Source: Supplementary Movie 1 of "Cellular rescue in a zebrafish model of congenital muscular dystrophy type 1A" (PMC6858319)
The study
The authors use living zebrafish larvae lacking Laminin alpha2 (lama2-/-), a model of congenital muscular dystrophy type 1A, to follow individual muscle fibres and to test laminin replacement. Laminin is part of the basement membrane to which muscle fibres attach; in this mutant, fibres detach from it.

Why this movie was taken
To follow single diseased fibres in real time in the living animal. A DNA construct expressing GFP from the muscle-specific alpha actin promoter (actc1b) was injected into embryos, so only scattered differentiated muscle fibres are labelled (mosaic). GFP is shown as bright signal in a single greyscale panel. Each frame is a maximum projection of a confocal z-stack. The paper describes continuous time-lapse over 36 h from 3 days post-fertilisation; the frame interval is not given, and no clock or scale bar is visible in the first and last frames. The fibres' normal attachment sites are the matrix-rich vertical myosepta, which are not marked in these frames. The dark branched patches are not identified.

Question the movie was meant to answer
What do individual labelled muscle fibres in a lama2-/- larva do over time, in shape, position and contact with their surroundings?

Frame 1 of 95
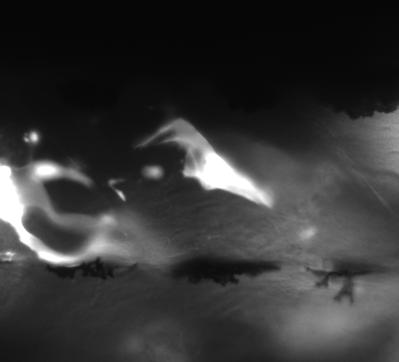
In zebrafish trunk muscle, each multinucleate fibre normally runs nearly straight across one segment, its ends anchored to the vertical myosepta. Laminin alpha2 in the basement membrane binds receptors such as dystroglycan and integrins, which link through the membrane to the contractile machinery, so that force passes into the matrix. Without it, as other work on this mutant shows, contraction can pull fibre ends loose. Mosaic GFP, made only in differentiated muscle, lets single fibres be followed to see whether they shorten, move, stay in contact or die.

Some labelled muscle is already abnormal at the start. The central cell or small bundle has a dense, tapering body and a thin, sharply bent extension that splits into strands, rather than one taut span. Nearby labelled muscle curves into hooks and loops, suggesting lost tension along its length. The dense GFP could reflect cytoplasm packed into a shortened fibre, but high expression or overlap in the projection could produce it too. Small isolated GFP bodies may be fibre fragments or out-of-plane parts of intact cells. Detachment probably preceded filming, but the unmarked myosepta leave this unproven. Dark gaps hold no detectable GFP and may still contain unlabelled fibres; the branched dark patches are probably pigment cells.

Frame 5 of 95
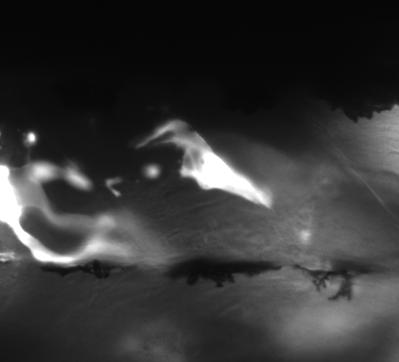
Part of the loose muscle is remodelling while the larger fibres hold their position. In the hooked upper branch, GFP declines in the swelling near its base and builds up in the distal tip. The tip thickens from a thin tail into a blunt lobe, leaving a dimmer waist between them. The change grows steadily from about frame 3, so it is not flicker. Cytoplasm is probably pooling as the unsupported end retracts, which could be an early step toward pinching apart. The branch is not visibly severed, though, and two overlapping fibres shifting in depth could look similar.

The small V-shaped body nearby shortens one arm, as a retracting fragment might, but it could also be rotating. The central fibre's dense body and tapered end stay in place, so no new detachment is visible. Its bend does change: the broad, GFP-filled outer margin thins and becomes notched, while the extension beyond it brightens. Cytoplasm may be withdrawing from a margin that carries no load and moving along the fibre, or an overlapping strand may be shifting in depth. The dense body is too bright on this display to reveal small losses of GFP, so only a gross rupture is argued against.

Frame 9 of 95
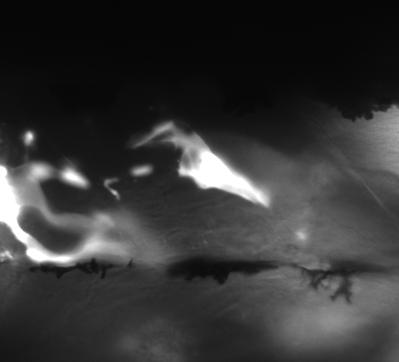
The hooked branch continues to gather its GFP into the distal tip, which becomes brighter and more sharply bounded while the waist behind it stays dim. This fits cytoplasm condensing in a poorly supported end that may be pinching off, but a faint bridge remains, so separation is not shown and a shift in depth could still contribute.

The small isolated body between this branch and the central fibre switches between round and elongated more than once. It is therefore probably loose, either a tumbling fragment or a mobile cell carrying GFP-filled debris, rather than part of an anchored fibre. The V-shaped body bends but keeps both arms, so the retraction suggested earlier is not sustained.

The central fibre finishes losing the outer margin of its bend: the notch reaches background by about frame 7 and stays open. The sharper peak is therefore what remains of the bend after GFP-filled material left or shifted in depth, and need not mean that the extension has folded further. The dense body and tapered end keep their shape and stay bright, so the cell as a whole shows no sign of gross rupture.

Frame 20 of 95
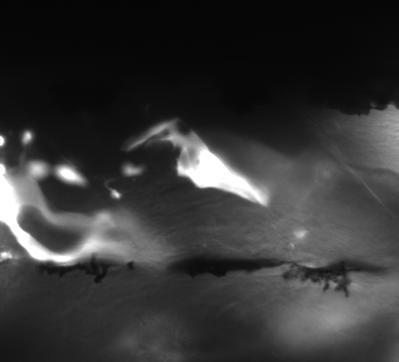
The hooked branch has settled into two swellings joined by a dim waist. The waist does not darken further and stays above the level of the empty tissue around it, so a thin bridge of cytoplasm, or blur from the two bright ends, probably still fills it. The swelling near the base looks rounder but its GFP only fluctuates, as small depth shifts could produce. A slack strand that has lost tension and cytoskeletal support could bead this way under membrane tension, which weakens the earlier one-way pooling idea, but severing is not shown.

The V-shaped body shows a similar change. One arm thins to a faint filament while the other shortens and, by the end, rounds into a compact bead, so retraction or fragmentation is again plausible. The isolated body nearby turns dimmer and lobed, supporting a loose, changeable structure.

The central fibre keeps its dense body, but its thin extension brightens and its tip advances a little, with its strands easier to separate. Cytoplasm may be entering the extension as it lengthens, although slack unfolding would also move the tip. The branched dark patches rearrange their processes, supporting their identity as pigment cells.

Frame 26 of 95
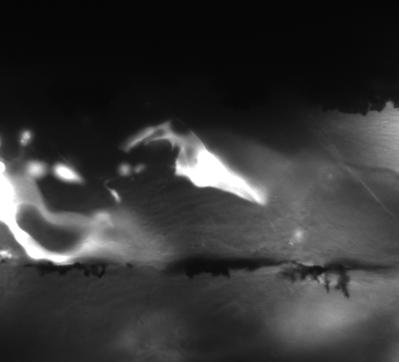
The loose muscle keeps fragmenting while the larger fibres stay GFP-filled. The isolated body beside the central fibre resolves from one lobed mass into a larger round bead and a smaller neighbour, with a dim gap that persists to the end. Membrane-bound cytoplasm with little cytoskeletal support could pinch apart this way, although a mobile cell carrying GFP-filled debris could also change shape.

The two beads of the hooked branch remain separate-looking, which favours a lasting constriction over a passing fluctuation. The V-shaped body alternates between a compact and an elongated bead on its filament, so the rounding noted earlier was not a lasting step.

The central fibre's extension relaxes from a sharp peak into a broader arch, with its strands more open, while its dense body barely moves. This fits slack shifting within a weakly tensioned end, without visible rupture. The looped muscle's tip sharpens abruptly as other structures also change, so a depth shift is likelier than new retraction.

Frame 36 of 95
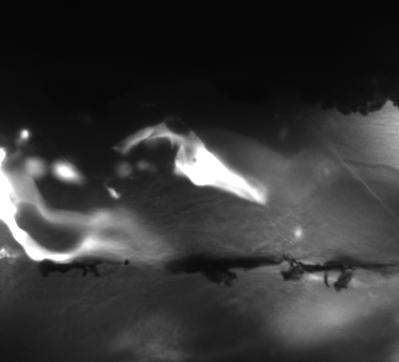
The loose fragments are now faring differently from the larger fibres. The pair of beads beside the central fibre draws apart and fades progressively, most clearly after about frame 31, supporting a real split rather than one body changing shape. Neighbouring GFP bodies stay bright, so bleaching alone does not explain the fading. The beads may be leaking or degrading their GFP, or being digested by phagocytes, but they could also be sinking out of the imaged depth; no engulfing cell is visible.

The V-shaped body keeps a compact bead while its filament becomes hard to detect, and the hooked branch remains as two beads, so that constriction is long-lived.

The central fibre's weak end keeps advancing and filling. Its tip has moved steadily since about frame 10, ends in a fine point from about frame 31, and the extension behind it becomes thicker and brighter. Pure unfolding of slack would move the tip without adding GFP, so cytoplasm is probably flowing into a growing or pulled-out end, although rotation into focus could add to the brightening. The dense body stays in place, so the fibre remains deformed but without visible gross rupture.

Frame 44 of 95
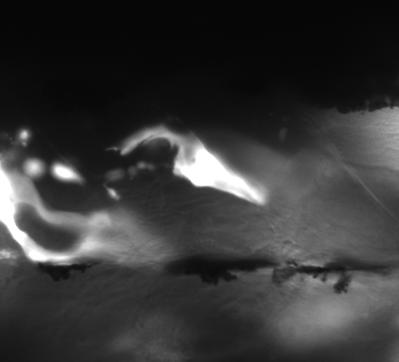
The loose muscle material continues to fragment while the large fibres hold together. Beside the central fibre, the larger fading bead flattens into a dim, irregular body around frame 40, and by frames 43–44 the pair has become a chain of several small bodies. Unsupported membrane-bound cytoplasm may be pinching into smaller pieces, or a phagocyte may be breaking it up, though no engulfing cell is visible. Other structures, including the round bead of the hooked branch, also sharpen after frame 41, so a depth shift probably helps reveal the chain. Its renewed visibility weakens the earlier suggestion that this material had simply lost its GFP.

The V-shaped body's filament reappears, so it had not been lost. A separate small body near the pigment cells disappears between frames 37 and 39, by moving out of view, being cleared or rupturing.

The central fibre's fine tip lengthens slightly from frame 40, consistent with slack redistributing or a remaining tether, while its GFP-filled body stays in place, still without gross rupture.

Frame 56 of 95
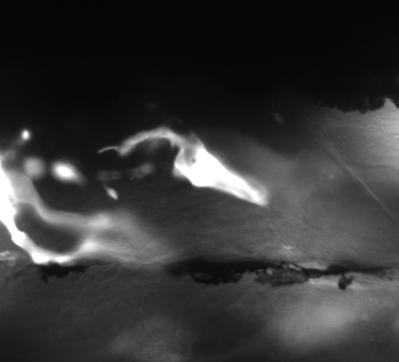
The central fibre is being drawn out at its weak end while its thick body stays put. Its fine tip lengthens steadily into a curved filament, yet the arch behind it barely flattens. Unfolding slack therefore explains the growth less well than a thin tether of membrane and cytoplasm, perhaps pulled by a remaining contact or a moving neighbour. The body stays GFP-filled. A small dark spot sharpens where the extension joins it, possibly a vacuole or a gap between strands.

The looped muscle's outer edge, smooth at first, becomes scalloped with small swellings from about frame 50. Local loss of cytoskeletal or membrane support could cause this, as an early stage of beading, but the fibre remains continuous.

The chain beside the central fibre briefly looks joined near frame 48, then regroups into two dim, irregular bodies. This weakens the earlier idea of progressive pinching into smaller pieces; mobile debris or a cell carrying it fits as well. The hooked branch's beads persist unchanged.

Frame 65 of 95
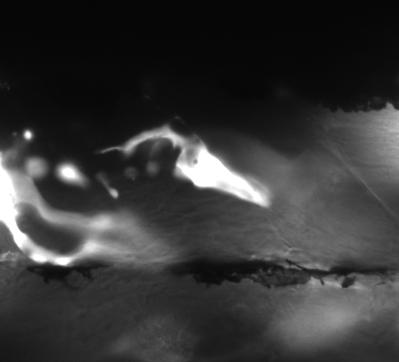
The loose muscle material is rounding up again while the large fibres stay intact. Beside the central fibre, the two irregular bodies resolve by frame 59 into three small, dim beads, the nearest of which then fades. As it fades, a faint strand becomes visible running from the arch down toward this bead. The bead may therefore be the swollen end of a dim strand of the fibre itself rather than a free fragment, though overlap in the projection could align them by chance. By frame 65 the farthest bead is no longer distinct, and the V-shaped body's filament reaches its position. They may have joined, or this bead may have been the filament's swollen, out-of-plane end, so separate fragments cannot be counted reliably here. A tiny GFP body moves slowly away from the small bright bead above the hooked branch. Similar satellites lay beside that bead near frames 1, 26 and 44, so fresh shedding is not established.

The looped muscle's outer edge stays scalloped and its lower swellings become more distinct, so that change was not transient. The fibre remains continuous, so this is at most partial beading.

The central fibre's fine tip straightens with little further growth. This fits a tether under slight tension, though no contact is visible. Its body keeps its shape and stays bright, again without gross rupture.

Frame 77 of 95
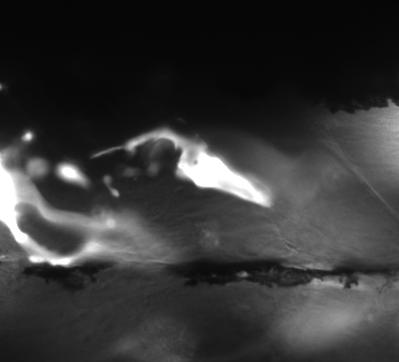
Small speckled cells are now moving through the diseased muscle while the large fibres stay intact. Specks separate from a bright patch beside the pigment cells, are distinct by frame 67, travel along the pigment stripe and then spread into a faint granular body within the muscle by frame 77. That travel suggests a motile cell, perhaps a macrophage carrying GFP debris or autofluorescent granules, though its type is unproven. Meanwhile the swelling on the looped muscle's upper arm condenses into a round bead by frame 76, and a granular patch appears beside it at frame 77. A cell may be arriving over the fibre, or fibre cytoplasm may be gathering into a bead; neither cell visibly engulfs a fragment.

The middle bead of the chain smears into a dim, irregular streak after frame 71, while the nearest stays aligned with the faint strand from the arch. The V-shaped body becomes a dumbbell with its beads still joined, so loose material keeps reshaping without clear separation. The looped muscle's lower swellings become more distinct, yet it stays continuous.

The central fibre's tip resumes its advance, by about as much as between frames 44 and 56, and straightens further. Renewed pulling on a tether or active extension could do this. The body keeps its shape and place.

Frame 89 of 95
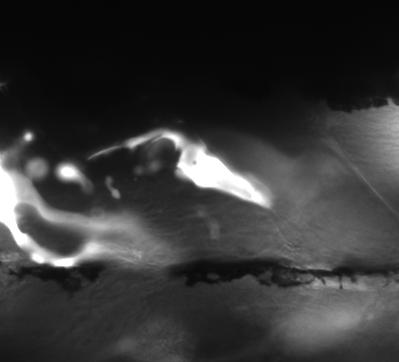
A compact GFP body leaves the looped muscle. The bead on the upper arm moves off by frame 79, crosses toward the lower arm, alternating between a compact spot and a ring as it passes through focus, and reaches the pigment stripe by about frame 83. The arm's swelling is dimmer afterward. Some fibre material may have been shed or carried off by a motile cell, but a bright cell that merely overlay the arm would leave the same picture. The granular patch does not travel with the bead; a faint ring remains over the arm. Specks appear beyond the stripe near frame 86 and a speckled patch over the lower arm at frame 89, from this or other cells. The granular body within the muscle becomes a dim, elongated form by frame 79 and stays nearby, so it may have paused. Neither cell type nor debris uptake can be established.

The outer bead of the hooked branch rounds up, leaving a dimmer, curved tail, as cytoplasm gathers in an unsupported piece. The dim chain alternates between separate and joined beads, while the dumbbell stays joined.

The central fibre's arch opens into two strands by frames 87–89, consistent with neighbouring strands slipping or fraying, or with sharper focus. Its tip stops advancing by about frame 82, and its body shows no gross rupture.

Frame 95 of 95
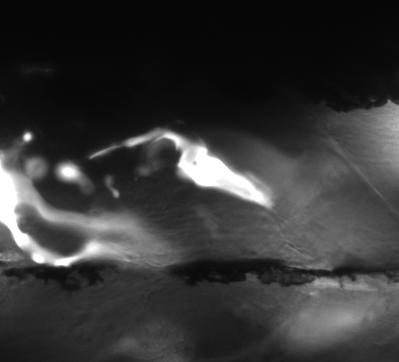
The large fibres end the movie deformed but intact, while little around them changes. The central fibre keeps its dense body and nearly straight tip, with no further growth. The tip now lies close to the course of a faint oblique line glimpsed beside the hooked branch earlier in the film, and the opposite, tapered end meets another such line. If these are myosepta, the fibre may again span its segment and its tip may have stopped because it found matrix to hold; contact is not resolved, and the lines are unlabelled. The arch's two strands do not separate further, so progressive fraying is not supported. The looped muscle keeps its scalloped edge and stays continuous.

The dim chain beneath the arch blurs into one joined, irregular body by about frame 92, below the faint strand from the arch, again fitting reshaping debris, a cell carrying it or a dim fibre strand better than stepwise fragmentation. The dumbbell and hooked-branch beads persist. The speckled patch over the lower arm is gone by frame 91, as a passing cell would be, while the faint ring over the upper arm remains. The elongated granular body fades, by moving deeper or dispersing.

A badly distorted fibre has thus survived the whole film. This agrees with other work on this mutant, where a dye that enters leaky fibres stained only occasional necrotic ones at 3 days (PMC3428294), although small leaks and later death remain untested here.

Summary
Muscle fibres normally span a segment, with force passing through receptors into laminin-rich matrix at the myosepta. Other work on this mutant shows that fibres can pull loose without Laminin alpha2 (PMC3428294). Here the labelled muscle is already bent, hooked and looped at frame 1, so any detachment probably preceded filming.

The central fibre remodels at one end only. The outer margin of its bend loses GFP by frame 7. From about frame 10 to frame 82 its weak end advances, with a pause near frames 56–65, by roughly 40% of the spacing between the two clearest oblique lines in the tissue. The extension thickens and brightens until about frame 50, draws out a fine tip, straightens, and then holds to frame 95. The dense body and tapered end stay in place. Loose material reshapes: the hooked branch gathers GFP at its tip and has two swellings by about frame 9, whose dim waist darkens slowly to the end. Small bodies beside the central fibre repeatedly separate, merge and blur, and one aligns with a faint strand from the arch after frame 60. The looped muscle stays continuous but gains swellings along its edge from about frame 50, and a bead leaves its upper arm at frames 78–79. Speckled, probably motile cells cross the tissue after about frame 65 without visibly engulfing fibre pieces.

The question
The movie answers this partly. It clearly shows that a badly deformed fibre, or small bundle, persists throughout filming without gross membrane rupture while extending its weak end over most of the film. This is remodelling, not passive survival alone. Loose pieces meanwhile bead and reshape.

It does not show a fibre detaching, because the distortion exists at frame 1. Reattachment is plausible, since the tip approaches a faint oblique line and then stops (frames 82–95), but the myosepta are unlabelled and contact is unresolved. The dense body is saturated on the display, so small GFP losses would be missed, and slow leaks need a permeability dye. Overlap and depth shifts limit the tracking of small pieces.

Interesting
1. The central fibre's weak end advances and fills with GFP before it stops. The fibre may be actively extending toward matrix, or a remaining adhesion or neighbour may be drawing it out. I am confident of the advance but unsure of its cause. Labelling membrane, F-actin and matrix, then cutting the tip with a laser, would test for tension.

2. The hooked branch's swellings remain for more than 80 frames, although probable motile cells pass nearby. Sealed fragments may lack signals that attract phagocytes. I am moderately sure of persistence, but separation and cell identity are uncertain. Macrophage and phosphatidylserine reporters, with photobleaching of one bead to test for continuity, would help.

3. The central fibre's tapered end meets a faint oblique line, clearest from about frame 65, and its advancing tip ends near another, seen beside the hooked branch mainly before frame 65. If both are myosepta, one end stayed anchored while the other regained its segment boundary. This is a guess. A matrix or integrin marker would locate the boundaries and show whether adhesions form where the tip stops.

